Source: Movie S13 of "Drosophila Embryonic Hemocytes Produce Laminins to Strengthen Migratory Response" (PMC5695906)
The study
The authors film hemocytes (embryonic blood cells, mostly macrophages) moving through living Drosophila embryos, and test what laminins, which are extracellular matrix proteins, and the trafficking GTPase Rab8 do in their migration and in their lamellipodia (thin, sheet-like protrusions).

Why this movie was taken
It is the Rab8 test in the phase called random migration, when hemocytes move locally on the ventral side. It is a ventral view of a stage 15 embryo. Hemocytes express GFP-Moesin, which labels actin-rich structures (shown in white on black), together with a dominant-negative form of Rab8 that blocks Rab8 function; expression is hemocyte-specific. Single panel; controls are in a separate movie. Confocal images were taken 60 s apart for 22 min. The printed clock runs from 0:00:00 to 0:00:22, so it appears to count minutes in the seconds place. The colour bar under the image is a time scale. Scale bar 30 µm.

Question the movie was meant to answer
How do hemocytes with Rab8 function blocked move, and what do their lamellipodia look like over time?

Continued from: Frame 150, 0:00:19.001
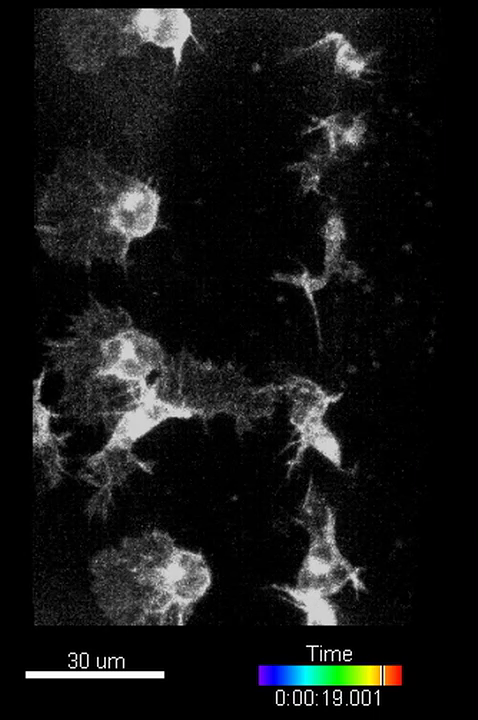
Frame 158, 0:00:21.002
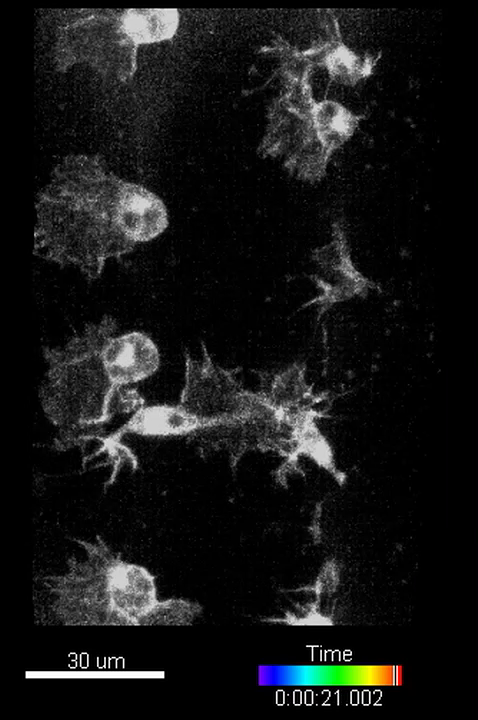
The two laterally polarised Rab8-blocked hemocytes now diverge. The posterior one keeps moving, carrying its body about 10 µm laterally in two minutes behind its broad sheet, the clearest persistent run so far, although a small second sheet opens at its rear by minute 21. The front cell of the anterior lateral pair advances slightly, then slips 3 µm back while its wide lamellipodium remains, so a large sheet alone does not ensure net advance.

The actin-rich junction between that front cell's posterior partner and the central cell releases by minute 20, and the partner's body rounds up. The central cell shifts about 4 µm medially, its lateral tail sheet collapsing to curved spikes. A straight, dense actin band first runs toward the opposite hemocyte, then sheet spreads around it. This suggests that the midline contact holds under tension as the lateral anchor gives way.

Across the midline, an anterior hemocyte spreads a medial lamellipodium that joins its neighbour's, although its body may have entered focus. Posteriorly, another retracts its anterior sheet and rounds up, then mostly vanishes, probably leaving the focal plane.

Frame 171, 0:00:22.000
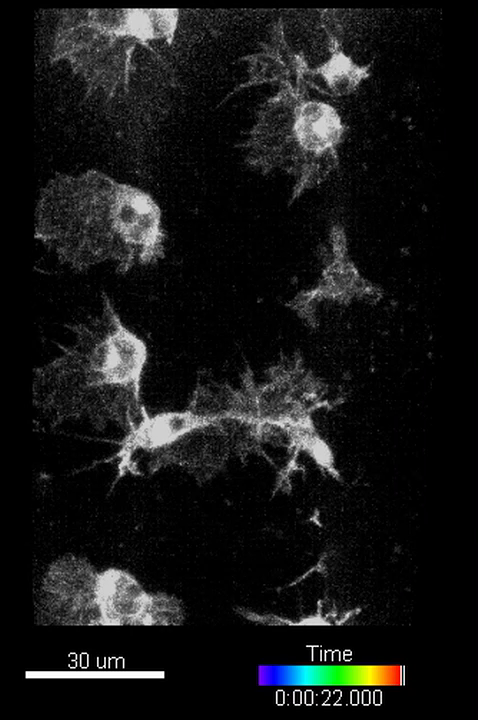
The Rab8-blocked hemocytes end the movie still remaking contacts and fronts within a minute. At the midline, the central cell and the opposite hemocyte now share a nearly continuous, slightly bowed actin band, crossed by a fine transverse line where their sheets probably meet. In normal hemocytes that collide, the two actin networks couple and an actin fibre forms across the contact under raised tension (PMC4398973), which would explain the band, although overlap could mimic it. Sheet spreads beside it, and the central body hardly shifts.

The posterior partner of the anterior lateral pair touches the central cell again with a taut, actin-rich process. Its former neighbour keeps its lateral sheet, but ruffles at its rear and barely travels. The posterior runner slows, moving only 2–3 µm, with a smoother front and a second sheet still open at its rear, so its run may be losing direction. Across the midline, an anterior hemocyte instead moves about 3 µm toward its medial sheet.

Rab8-blocked hemocytes can therefore still protrude, release contacts and crawl briefly over these 22 minutes. Whether they do so at normal speed, persistence or lamellipodial size cannot be read from this embryo alone.

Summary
Hemocytes crawl by pushing out actin-rich lamellipodia, gripping matrix and releasing their rears, while contacts with neighbours redirect them. With Rab8 blocked, these hemocytes kept remaking their lamellipodia within a minute, but body movement was uneven. They began spread out and partly joined (minute 0). By minutes 4–6 several pairs drew apart, stretching the central cell's link to its lateral neighbour into a thin tether. Contacts then formed and broke repeatedly: an actin-rich bridge in the anterior lateral pair (minutes 11–13) gave way at 14, and two posterior cells abutted at 15 and separated by 17. The front cell of the anterior lateral pair pointed its main sheet one way at the start, the opposite way at minutes 4–9, back again at 11–16, and reversed once more from 17. Its body ended only about 4 µm from where it began. The posterior runner went further, about 10 µm between minutes 19 and 21. At 22 the central cell and its neighbour in the opposite row were joined by an actin band. Tension and adhesion probably drive these cycles, but neither was measured. The embryo's axes are not marked, so "midline" means only the gap between the two rows in view.

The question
The movie answers this partly. Rab8-blocked hemocytes still crawl, but mostly in short steps and reversals, with occasional runs (minutes 8–10 and 18–21). Their lamellipodia are thin, often broad and spiky-edged. They expand, collapse and re-form elsewhere within minutes, as in the front cell at 4, 11 and 17, and its partner at 14. Cells also release contacts and repolarise (4–6, 14, 17–18), though not always away from the neighbour. Rab8 block therefore does not abolish protrusion or migration. The study describes control hemocytes as holding a fairly constant lamellipodial orientation along their path. The front cell and its partner do not hold theirs throughout, which fits poor persistence but rests on two cells. A rough comparison with the study's control movie of random migration gave median body steps of about 1.9 µm per minute here and 2.3 in the control. With one embryo each, different fields and merging cells, that does not establish slowing. Control cells there also make long processes and contacts. Lamellipodial size cannot be compared, because control sheets are too faint.

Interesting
1. Hemocytes in contact form aligned actin structures: a bridge with a bright cap (minutes 11–13) and a band crossed by a fine line (22). In normal hemocytes an actin fibre forms across such contacts, and laser cutting there gives faster recoil than in freely moving cells (PMC4398973). These structures may therefore be the same tension-bearing link, still formed without Rab8 function. I am moderately sure, since overlap could mimic them. Two-colour labelling of neighbours and cutting in Rab8-blocked and control cells, scoring recoil, would test this.

2. A wide lamellipodium does not guarantee travel: the front cell slipped back by minute 21 while keeping its sheet. Its grip on matrix may be weak, perhaps through altered adhesion delivery. The event is fairly clear, but the cause is a guess and it is a single cell. Imaging integrin, laminin and actin flow alongside tracked bodies, with controls, would test it.

3. Many bodies contain dark, rounded holes (0, 6, 13, 22), probably phagosomes with engulfed corpses; one per cell could be the nucleus. Control cells in the study's random migration movie show them too, and normal stage 15 macrophages hold about six corpses each (PMC7262594), so the holes alone do not indicate a Rab8 defect. Whether their load or clearance changes is open. Apoptotic and lysosomal markers, with vacuole counts and speeds against controls, would test it.

